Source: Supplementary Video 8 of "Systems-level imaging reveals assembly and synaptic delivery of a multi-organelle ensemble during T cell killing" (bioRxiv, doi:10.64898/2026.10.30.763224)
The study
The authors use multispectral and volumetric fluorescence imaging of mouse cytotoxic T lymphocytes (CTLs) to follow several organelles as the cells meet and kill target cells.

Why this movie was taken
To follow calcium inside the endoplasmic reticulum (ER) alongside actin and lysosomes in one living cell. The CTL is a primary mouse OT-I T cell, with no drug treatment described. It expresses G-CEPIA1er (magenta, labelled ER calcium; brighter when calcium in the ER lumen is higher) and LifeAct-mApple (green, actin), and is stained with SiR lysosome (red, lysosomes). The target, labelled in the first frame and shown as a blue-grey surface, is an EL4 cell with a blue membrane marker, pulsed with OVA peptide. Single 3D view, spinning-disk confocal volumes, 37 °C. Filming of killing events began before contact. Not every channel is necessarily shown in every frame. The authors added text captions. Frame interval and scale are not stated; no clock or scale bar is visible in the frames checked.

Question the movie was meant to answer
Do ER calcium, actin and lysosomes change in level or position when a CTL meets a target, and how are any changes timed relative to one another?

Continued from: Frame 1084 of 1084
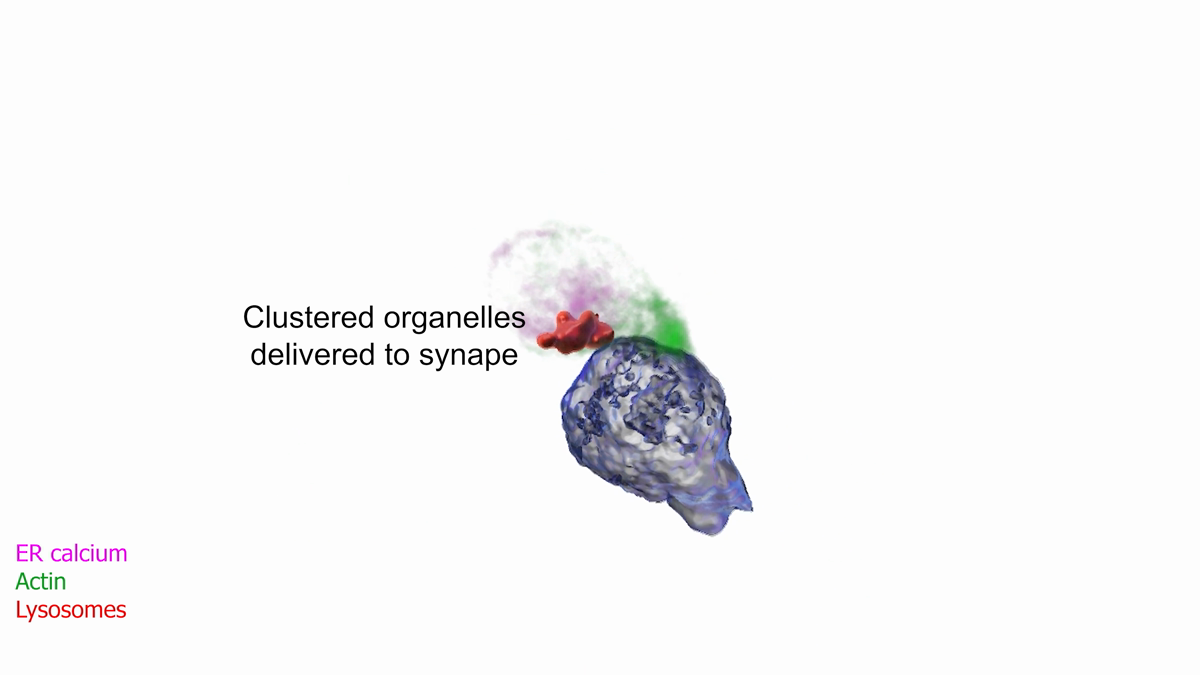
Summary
A CTL recognises peptide on its target through its T cell receptor. In T cells generally, the resulting IP3 releases ER calcium, and STIM1-Orai1 entry then sustains signalling while actin builds the synapse and lytic granules, which are modified lysosomes, move there. No clock is shown, so times are frame numbers. The movie shows seven still time points, not continuous motion. Frames 253–706 most likely show one pre-killing time point: an elongated CTL, its G-CEPIA1er signal strongest at one end, probably the uropod. Lysosomes (displayed from about 480) lie mostly in or beside that end, and actin (displayed from about 595) forms no rich interface. By 709 the CTL had engaged the EL4 cell, lost nearly all displayed ER calcium signal and concentrated actin at the contact. By 820 actin formed a continuous band while lysosomes grouped on the far side. ER signal had partly returned by about 935. By 971 actin at the contact had roughly halved and the leading lysosomes had closed most of the gap. By 1009 they lay beside the target as one group; by 1048 they abutted it in projection. Secretion and target death were not seen.

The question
Partly answered. All three change. ER calcium signal falls across the whole CTL while actin gathers at the contact (706 to 709), before bulk lysosome delivery. The actin band then strengthens (820, 935) and ER signal partly recovers with lysosomes still distant (935–969). Actin thinning and lysosome advance follow in the same jump (971), with arrival at 1009 and 1048. Whether calcium or actin changes first, whether actin thins before lysosomes move, and how long each step lasts are unresolved. How far the store empties is also unclear: the actin overlay alone nearly halves the displayed ER signal, and dim signal may be hidden. The partial rise argues against bleaching alone, but G-CEPIA1er also brightens where ER is denser. One cell gives an order, not a cause.

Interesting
First, the recovering G-CEPIA1er signal flanks the lysosomes (943) and advances with them (1009, 1048). ER and lysosomes may travel together around the centrosome, or that ER may refill first. Co-movement is fairly sure, its cause unsure. A calcium-insensitive ER marker and a centrosome marker, with ratio imaging, would separate these.

Second, lysosomes approach a lopsided contact, with actin dense against the target's opposite shoulder (971–1084). Granules may dock at an off-centre actin-poor zone, though a tilted synapse could look the same; confidence is low to moderate. In other CTLs, granules arrive where cortical actin is reduced [PMC4448150]. Face-on reconstructions and a degranulation reporter would test it.

Third, displayed ER signal shows no net rise after its partial return and is still well below baseline, at about a sixth, when lysosomes abut the target (1048). An underfilled store could keep Orai1 open and supply calcium for secretion. The low display is clear, though rendering and bleaching may contribute; the function is a guess. Cytosolic calcium imaging with Orai1 blocked after store loss, scoring delivery and degranulation, would test it.

